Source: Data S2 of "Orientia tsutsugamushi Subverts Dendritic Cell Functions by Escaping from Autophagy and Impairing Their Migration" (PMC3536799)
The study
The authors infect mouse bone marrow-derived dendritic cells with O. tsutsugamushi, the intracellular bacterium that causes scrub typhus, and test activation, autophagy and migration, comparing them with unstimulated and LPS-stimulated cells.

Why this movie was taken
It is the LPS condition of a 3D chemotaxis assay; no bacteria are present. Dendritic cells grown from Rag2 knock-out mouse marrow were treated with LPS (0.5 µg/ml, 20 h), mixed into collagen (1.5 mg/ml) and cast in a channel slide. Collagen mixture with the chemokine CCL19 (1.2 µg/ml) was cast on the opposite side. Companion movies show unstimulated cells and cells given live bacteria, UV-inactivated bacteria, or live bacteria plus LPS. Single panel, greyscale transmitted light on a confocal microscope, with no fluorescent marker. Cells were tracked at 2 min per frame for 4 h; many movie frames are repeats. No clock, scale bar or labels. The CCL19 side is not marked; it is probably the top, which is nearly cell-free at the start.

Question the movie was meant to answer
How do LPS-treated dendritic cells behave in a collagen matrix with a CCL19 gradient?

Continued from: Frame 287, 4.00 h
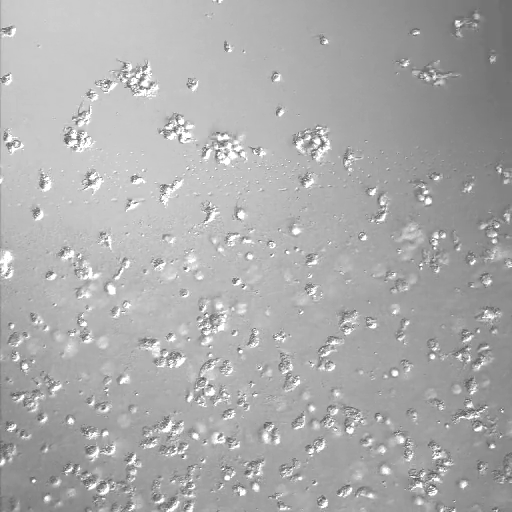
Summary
LPS matures dendritic cells through TLR4. In other work this raises CCR7, allowing CCL19 to bias crawling driven by actin protrusion; myosin II contraction sustains speed and passage through tight gaps more than direction (PMC6474329). Here the cells began confined to their own gel, rounded or clumped. Within two minutes they were extending and retracting processes in several directions without net advance. By 0.43 h a few ran toward the empty gel, and by 0.70 h about a dozen were ahead of the margin. Many paused at the speckled band, probably a gel interface, and some then worked through: roughly ten were past it by 1.20 h and fifteen by 1.48 h. The foremost reached the top of the field. Bursts alternated with stalls, while cells left clumps and freed or lost their tethers. From about 3.1 h cells pooled at the band, and whole clumps left the original gel, giving clusters that climbed together; by 4.00 h several large clusters lay beyond the band, and some had turned sideways. Many cells, including the core of the hooked clump, never left the original gel.

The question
The movie answers this partly. LPS-treated cells are clearly motile, and a substantial subset enters the facing collagen and crosses it: nearly cell-free at 0.00 h, it has leaders ahead at 0.70 h, widely separated cells at 1.71 and 2.69 h, and clusters at 4.00 h. Stationary round neighbours rule out drift. In the unstimulated companion movie, cells from a similarly crowded gel stretch and reshape, yet only about three lie in the facing gel at the end, and cells given live bacteria make almost no net advance. Crowding alone is therefore not enough, and LPS treatment goes with entry, though this rests on one movie per condition. Long runs by isolated cells fit CCL19 guidance. But the gradient is not visualised, its side is inferred, and cells started on one side only, so LPS could also have raised undirected motility; separating these needs a no-chemokine or uniform-CCL19 control.

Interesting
1. Late clusters form around and beyond the interface, some by gathering there and some by leaving the original gel as clumps, and some move as units. Adhesion, secreted attractants or a gradient distorted by CCR7 uptake of CCL19 could explain this. In the companion with LPS plus bacteria, many cells also cross but mostly stay scattered, so advance does not have to end in large clusters. Clustering is clear; its cause is uncertain. Block LFA-1 or ICAM-1, use CCR7-deficient cells, and image labelled CCL19.

2. Motility is split: some cells cross the field while round cells and clumps hold their places for four hours. Maturation may be uneven, some cells may be dying, or contacts may trap them. The split is clear; its cause is not. Combine a live CCR7 label and a viability dye with tracking, and compare dispersed with clumped cells.

3. Cells pause at the speckled band, then pass at different speeds; of two pairs that stalled there, one cell of each crossed well before its partner. Squeezing the nucleus through a locally dense matrix could set the delay, and so could a gradient still forming: labelled CCL19 in another collagen chamber took two to three hours to settle (PMC9234131). I am moderately confident of the delay but not of the mechanism. Image the collagen by reflection with labelled nuclei, and inhibit myosin II or Arp2/3, which helps dendritic cell nuclei through constrictions (PMC4796365), or vary gel density.

